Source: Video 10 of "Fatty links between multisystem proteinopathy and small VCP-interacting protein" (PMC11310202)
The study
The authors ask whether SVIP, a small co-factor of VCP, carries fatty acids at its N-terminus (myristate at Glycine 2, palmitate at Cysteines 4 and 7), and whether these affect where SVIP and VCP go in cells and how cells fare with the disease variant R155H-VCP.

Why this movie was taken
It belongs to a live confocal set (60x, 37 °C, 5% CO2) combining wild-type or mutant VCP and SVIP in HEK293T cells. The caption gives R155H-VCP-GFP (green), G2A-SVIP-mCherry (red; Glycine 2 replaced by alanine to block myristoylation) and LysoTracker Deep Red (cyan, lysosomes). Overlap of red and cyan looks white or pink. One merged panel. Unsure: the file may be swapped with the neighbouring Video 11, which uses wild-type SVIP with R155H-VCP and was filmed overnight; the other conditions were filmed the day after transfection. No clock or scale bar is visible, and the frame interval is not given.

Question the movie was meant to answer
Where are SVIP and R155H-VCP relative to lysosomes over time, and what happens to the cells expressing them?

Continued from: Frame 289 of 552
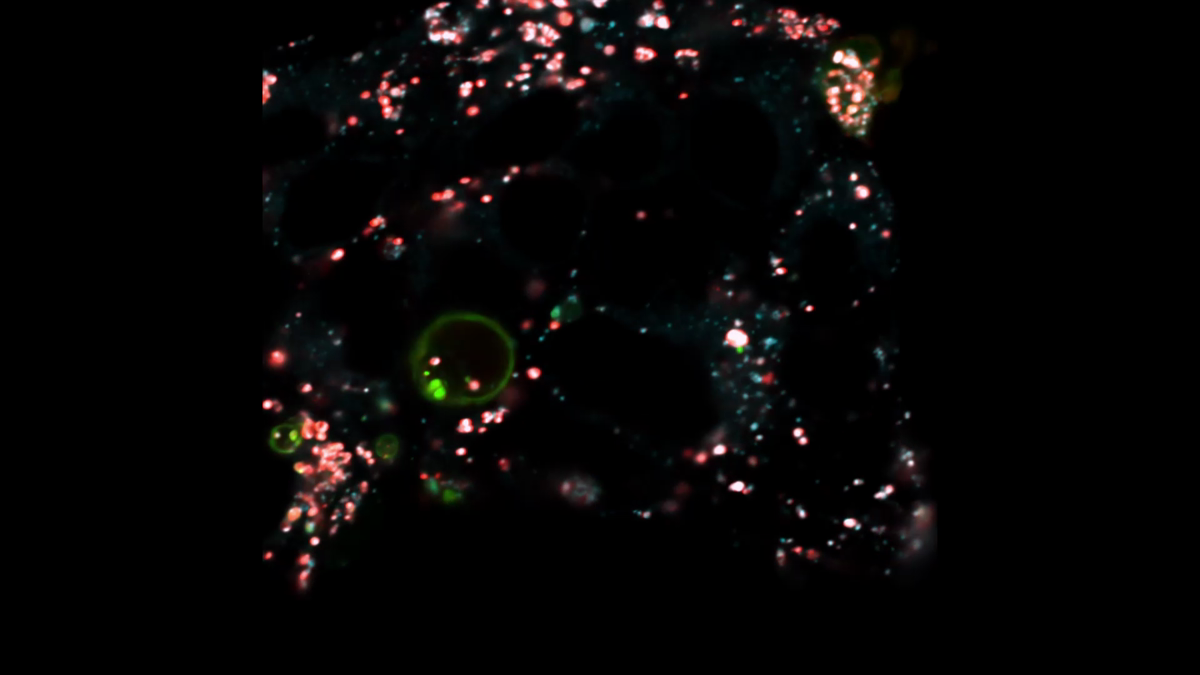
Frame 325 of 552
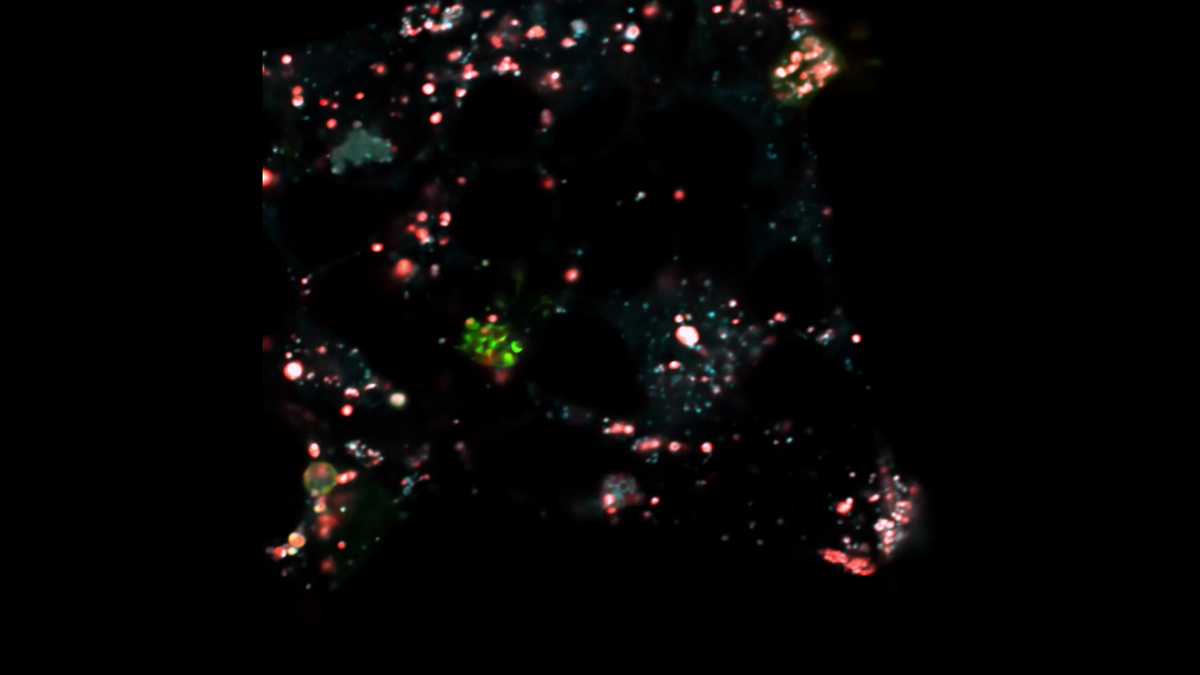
The ballooned R155H-VCP cell breaks down, supporting the reading that swelling was terminal. Its single shell is replaced by smaller VCP-rimmed sacs, then a ring with bright beads, and finally a compact knot of VCP-rich fragments with some SVIP. VCP staying on shrinking membranes again points to a bound or trapped fraction rather than freely soluble protein. The knot has almost no LysoTracker, so it is not visibly acidified.

Neighbours probably do take up some debris. A round VCP–SVIP–LysoTracker body appears and persists among a neighbour's vesicles, and a nearby VCP-rimmed sphere gains SVIP and LysoTracker signal inside. Both fit maturing phagolysosomes, though no phagosome marker confirms it. The LysoTracker-filled body returns sharply before fading again, so its earlier dimming was probably focal, not degradation. An irregular, low-SVIP LysoTracker mass also emerges among interior cells, its origin unclear.

The colony-edge VCP cell ruffles, then contracts around its still-acidic SVIP vesicles without breaking up.

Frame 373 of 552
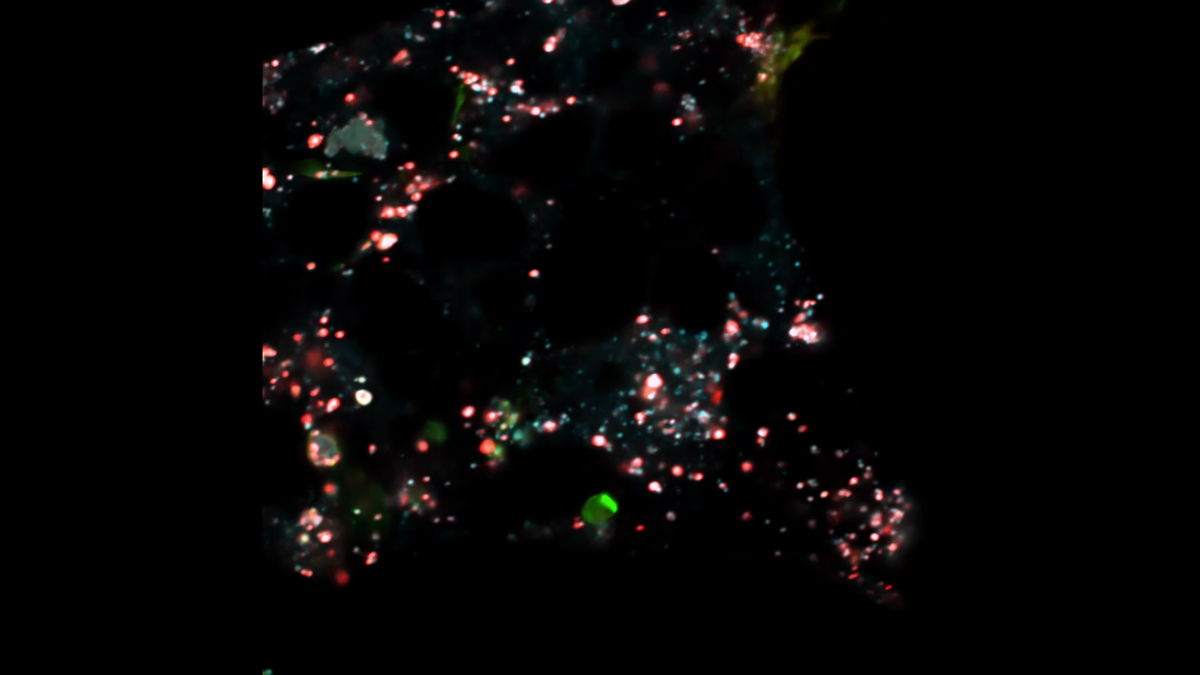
Neighbouring cells are probably clearing the dead cells' R155H-VCP debris. The last VCP-rich knot quickly loosens, then shrinks to dim fragments mixed with SVIP and LysoTracker vesicles. The VCP-rimmed sphere in the neighbour fills with LysoTracker and becomes studded with SVIP puncta while its rim weakens, and the small triple-positive body loses its VCP tint. Maturing phagolysosomes would do this, since acid quenches GFP before proteases destroy it, while mCherry resists both. Focal shifts could contribute.

The colony-edge VCP cell re-spreads rather than collapsing: it widens, then draws into a narrow, branched form with few SVIP vesicles left in its body. The earlier contraction was therefore not terminal, though thinning could still be retraction. Thin VCP-positive processes also appear between interior cells, their cell bodies unseen. Late on, a bright VCP sphere with a denser cap arrives abruptly, probably debris or a bleb entering this plane.

In a low-VCP cell at another edge, the SVIP-rich clump disperses into scattered vesicles, so its clustering was reversible.

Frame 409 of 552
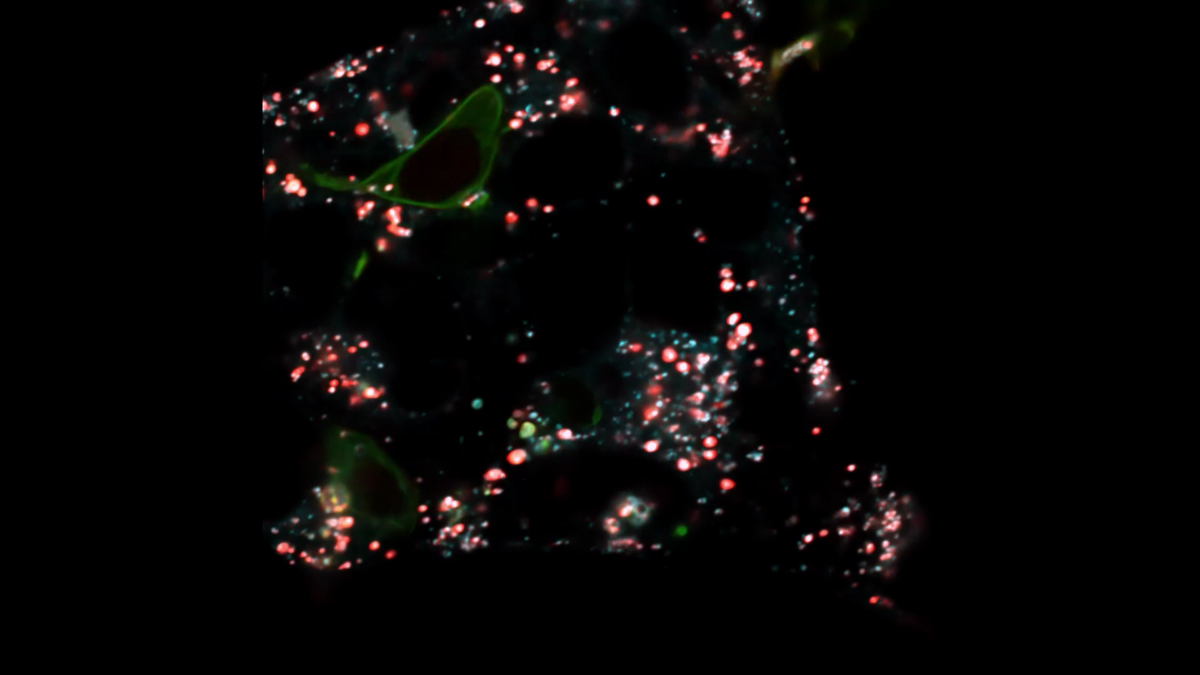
A further R155H-VCP cell now appears intact within the colony, probably the source of the thin interior processes seen before. Those lengthen, then a small VCP-filled patch gives way to a tapered body around a large nucleus. The cell most likely moved or rounded up into this plane, since that is faster than new expression would allow. VCP fills its cytoplasm, is stronger at its edge and is largely excluded from the nucleus, with dim SVIP following VCP through cytoplasm and edge. A faint SVIP haze does enter the nucleus, where VCP is nearly absent, whereas nuclei of cells without VCP are dark. That fits a small soluble SVIP or free-mCherry pool; it is far weaker than the strong nuclear filling in the study's diffuse SVIP cells and resembles the wild-type SVIP movie.

A second VCP cell sharpens around its nucleus beside the putative phagolysosome, which moves into packed SVIP–LysoTracker vesicles and regains VCP signal inside. Earlier GFP quenching was therefore incomplete or partly focal. Nearby VCP debris now occupies discrete round bodies, some LysoTracker-positive, consistent with uptake, and a dark vacuole with a faint VCP rim appears in the central cell. The bright capped VCP sphere, still LysoTracker-negative, disappears late, leaving a small fragment nearby; clearance is unproven. The colony-edge cell retracts to a narrow strand, so its re-spreading did not last.

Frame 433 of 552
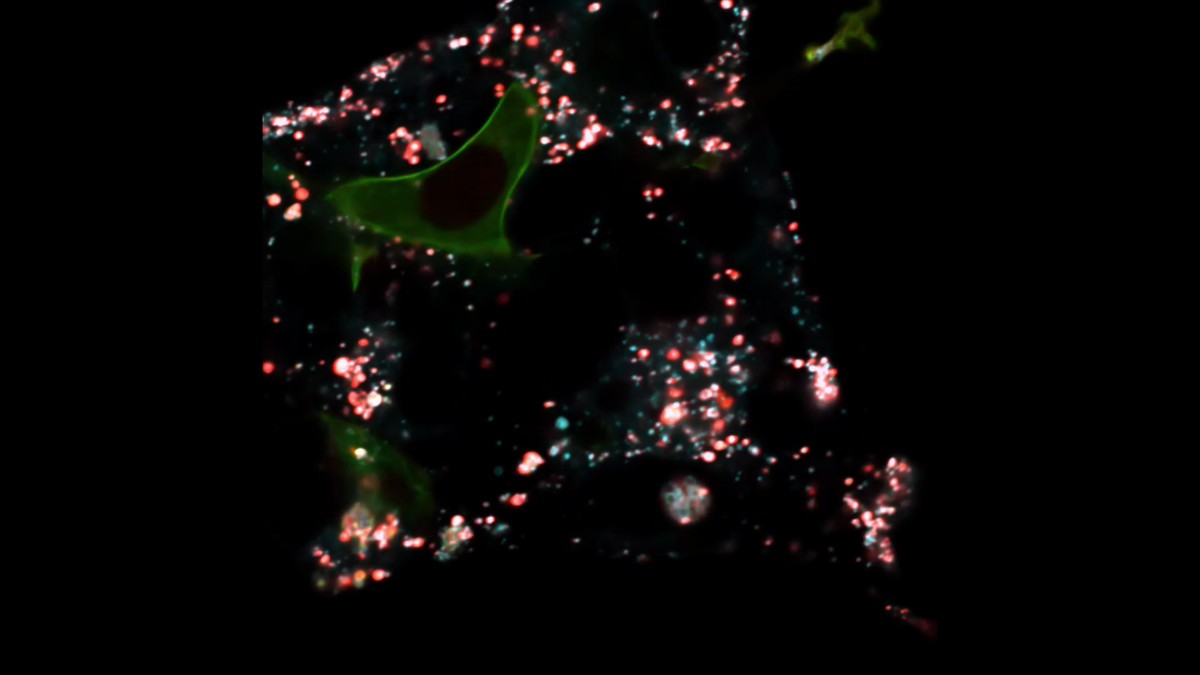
The R155H-VCP cell in the colony interior is spreading, not collapsing. Its narrow body broadens into a three-cornered one with fine processes, its nucleus stays intact, and VCP fills the cytoplasm evenly with a brighter edge. Part of this gain may be the cell settling into the focal plane. It holds few SVIP–LysoTracker vesicles in this plane, while a faint SVIP haze persists in its nucleus, so most of its VCP is clearly not lysosomal.

Neighbours continue to process debris. The small VCP-rich bodies in the central cell disappear early, and a LysoTracker-rich body with little VCP is there by the end; acid quenching fits, but drift out of focus could too. The putative phagolysosome beside the second VCP cell loses VCP tint again, and that cell dims. A loose vesicle cluster nearby rounds into a compact LysoTracker-filled sphere studded with SVIP. It may be a new phagolysosome or fused endolysosomes, or the LysoTracker-filled body that left this plane earlier in the same area, in which case its contents have lasted a long time.

The colony-edge cell pulls further outward as a ragged, branched remnant. Diffuse SVIP and VCP overlap there, and most vesicles leave this plane, consistent with retraction but not proof of death.

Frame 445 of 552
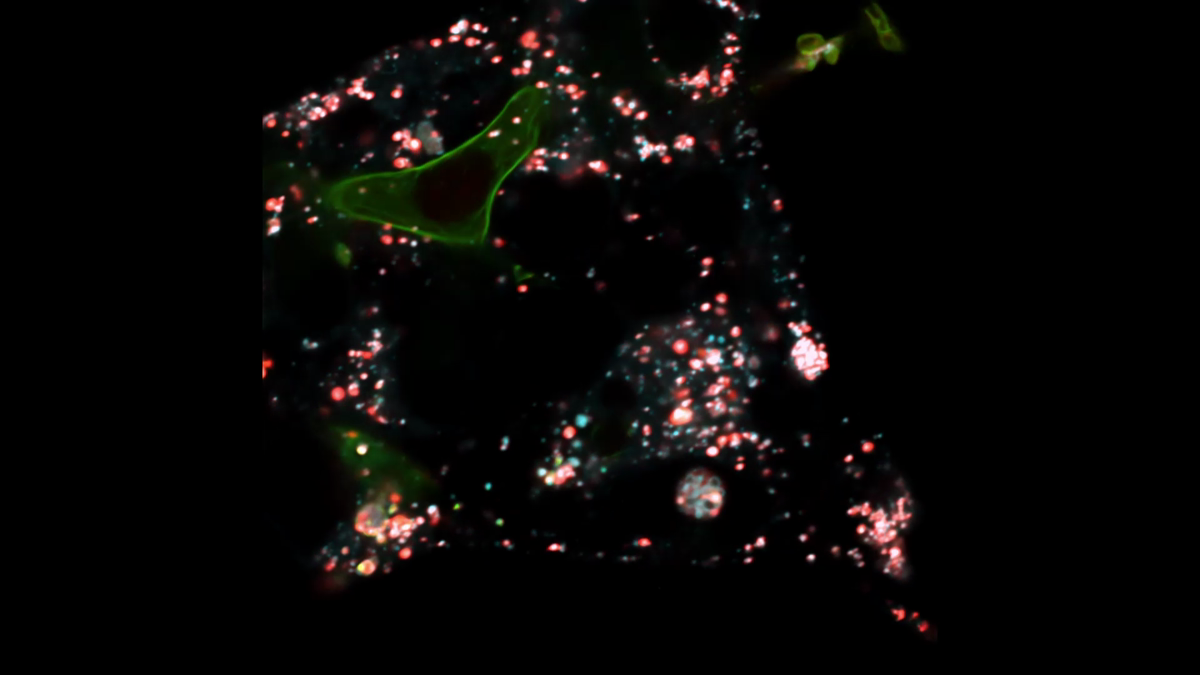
The colony-edge R155H-VCP cell is being drawn out at its margin. Its ragged remnant becomes hollow, VCP-rimmed lobes around a few SVIP–LysoTracker vesicles, with a separate folded strand farther out, and a faint SVIP-bearing strand still leads back to the colony. Earlier cells showed such rims while blebbing and breaking up, but these could equally be retraction folds joined outside this plane, so its fate is open.

The interior VCP cell stays whole but narrows and pulls in a corner. Its cortical VCP sharpens as its cytoplasm dims, from contraction or a focal shift, and SVIP vesicles now visible inside it lack VCP rims.

The compact LysoTracker sphere persists and shows internal rings and dark vacuoles, so it holds many separate compartments; that fits undigested phagocytic cargo or clustered lysosomes better than one fully fused endolysosome. Beside the second VCP cell, SVIP edges the putative phagolysosome and a smaller body with a VCP-positive core, consistent with lysosomes delivering SVIP to engulfed debris. At another colony edge, SVIP–LysoTracker vesicles pack into a dense ball, perhaps as that margin contracts.

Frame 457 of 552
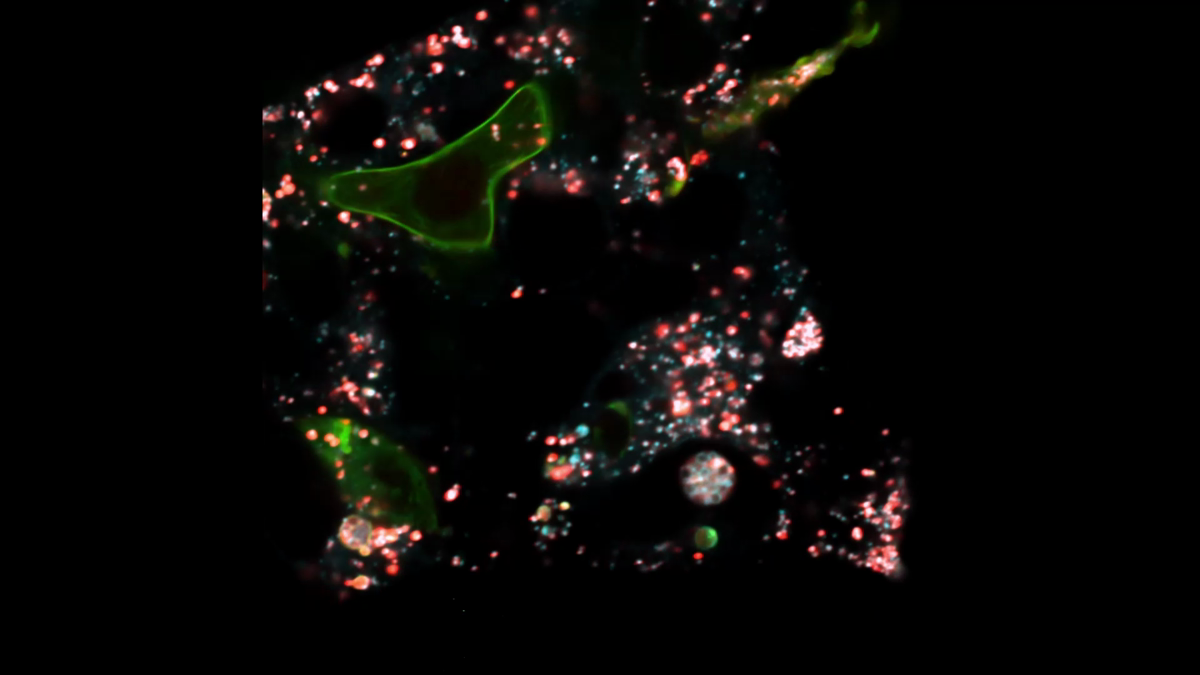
The colony-edge R155H-VCP cell is still joined to the colony. Its hollow lobes and separate strand give way, in one recorded step, to a continuous, ragged process reaching back to it, with diffuse VCP and SVIP and a row of SVIP–LysoTracker vesicles. The rims were probably retraction folds of a cell joined outside the plane, though its viability is still uncertain.

The interior cell re-broadens, keeping cortical VCP and SVIP vesicles without VCP rims, so its narrowing was reversible. The second VCP cell also returns, with a dark probable nucleus, and gains a bright irregular VCP deposit close to SVIP vesicles, possibly an aggregate or a dense membrane fold; no marker distinguishes them.

The compact LysoTracker sphere remains multicompartmental, arguing against rapid digestion or fusion. Below it a capped VCP sphere appears that also carries SVIP and LysoTracker. The bright capped sphere seen in this area before had almost no LysoTracker, so if this is the same remnant, shrunken and returned to focus, it has since been engulfed and begun to acidify. Its VCP signal survives, so acid quenching is incomplete. The VCP crescent bordering a dark vacuole in the central cell is clearer, perhaps engulfed material.

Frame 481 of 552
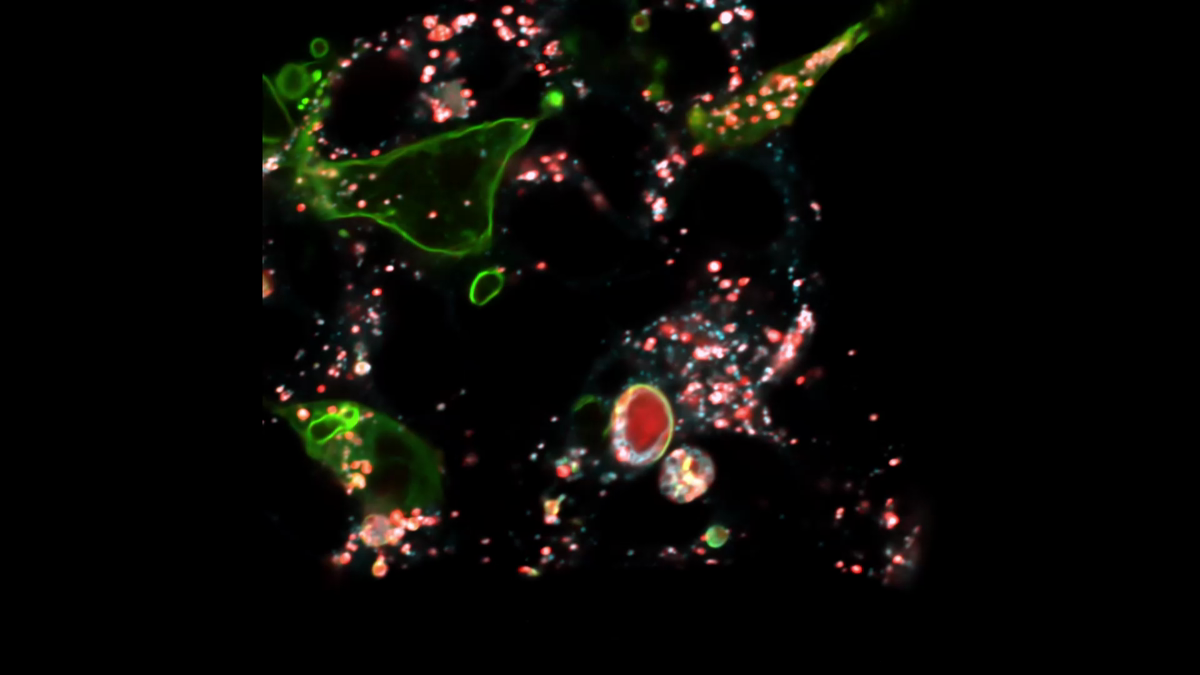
A large oval body abruptly replaces a small SVIP–LysoTracker cluster in the central cell, and R155H-VCP and SVIP are both strong on its rim. Its core is filled with diffuse SVIP signal, and LysoTracker-positive vesicles crowd the shell between. Dimmer SVIP already accompanied VCP at other cell edges, so sharing is not new; the brightness here and the LysoTracker shell are. This is probably a dying cell or large fragment, perhaps engulfed, with mCherry in a condensed nucleus; an SVIP-filled vacuole is possible. The shared rim permits co-recruitment but does not prove SVIP tethers VCP. The compact LysoTracker sphere gains growing VCP–SVIP deposits inside, so its VCP is not simply being quenched.

The second VCP cell's bright deposit opens into hollow VCP-lined loops, favouring membrane folds or vacuoles over the suggested aggregate. The interior cell's smooth edge wrinkles, and VCP-rimmed spheres and a closed ring appear nearby, resembling earlier blebbing, though it remains whole.

The colony-edge cell broadens and fills with SVIP–LysoTracker vesicles, supporting survival. The dense vesicle ball elongates along its margin, so that packing was reversible.

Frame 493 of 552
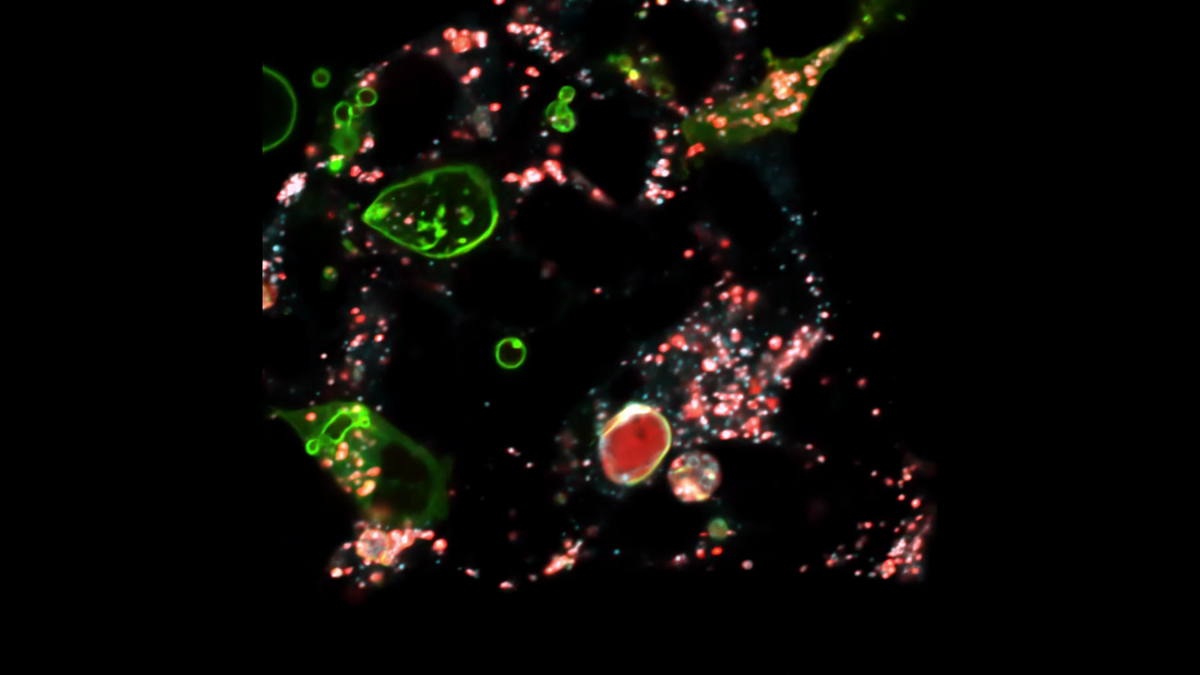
The interior R155H-VCP cell now appears to be failing. It withdraws its corners and rounds into a teardrop with a bright VCP rim, an emptier cytoplasm and no clear nucleus. Dim SVIP peaks along the same rim, at roughly a third of the VCP signal, and also marks the new VCP-bright clumps and branched strands inside, probably infolded membrane or condensed material; the few SVIP vesicles left in this plane are separate from these. SVIP is therefore present where it could tether VCP, although co-distribution alone cannot show that it does. VCP-rimmed spheres lie where its process had been, and the body at its tip becomes lobed, as expected for blebbing; earlier cells collapsed from similar states, but others recovered.

In the central cell, the oval body's SVIP-filled core expands towards the shared rim, while the LysoTracker shell thins into a cap. This favours a swelling compartment over the suggested condensed nucleus, unless the focal plane shifted. The compact sphere loses much of its VCP signal, consistent with quenching or focal change.

The second VCP cell keeps its loops, and the colony-edge cell remains intact.

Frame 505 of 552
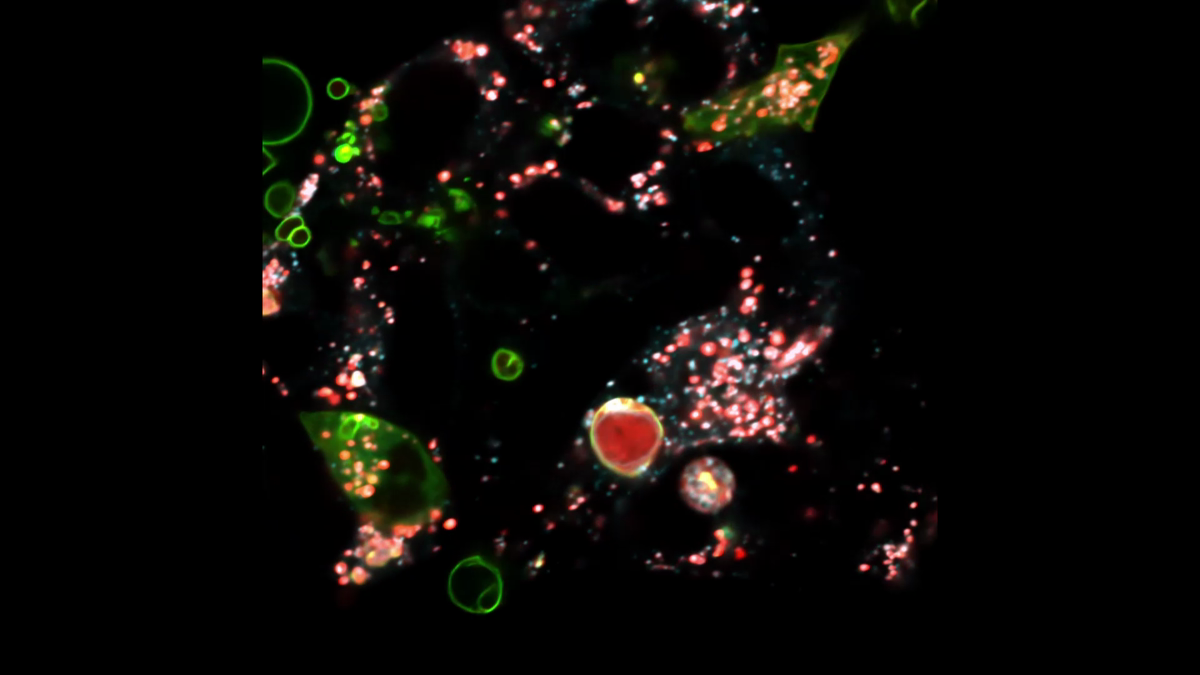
The interior R155H-VCP cell collapses, so its teardrop rounding was terminal. Its continuous rim is gone, leaving small VCP-rich fragments and flattened sacs where the body had been, with almost no LysoTracker and few SVIP vesicles among them. More hollow VCP-rimmed spheres now lie among the nearby cells, and another, with an internal fold, appears outside the colony. Some may be its shed blebs, but others probably drifted into focus. The shells differ in SVIP: large hollow ones carry only about a fifth to a quarter as much SVIP as VCP signal, while smaller ones carry more, and one small sphere is filled with SVIP inside a VCP rim. VCP thus stays on membranes over a wide range of SVIP, which neither shows nor excludes tethering by SVIP.

In the central cell, the oval body rounds up and keeps its SVIP-filled core and shared VCP–SVIP rim, so it is a stable compartment or retained remnant rather than one being digested quickly. The compact sphere regains a bright VCP–SVIP deposit at its centre, so its earlier VCP loss was at least partly focal or due to internal movement, not complete quenching.

The second VCP cell survives as its loops gather into a tighter cluster. The colony-edge cell broadens around its SVIP–LysoTracker vesicles, further supporting its viability.

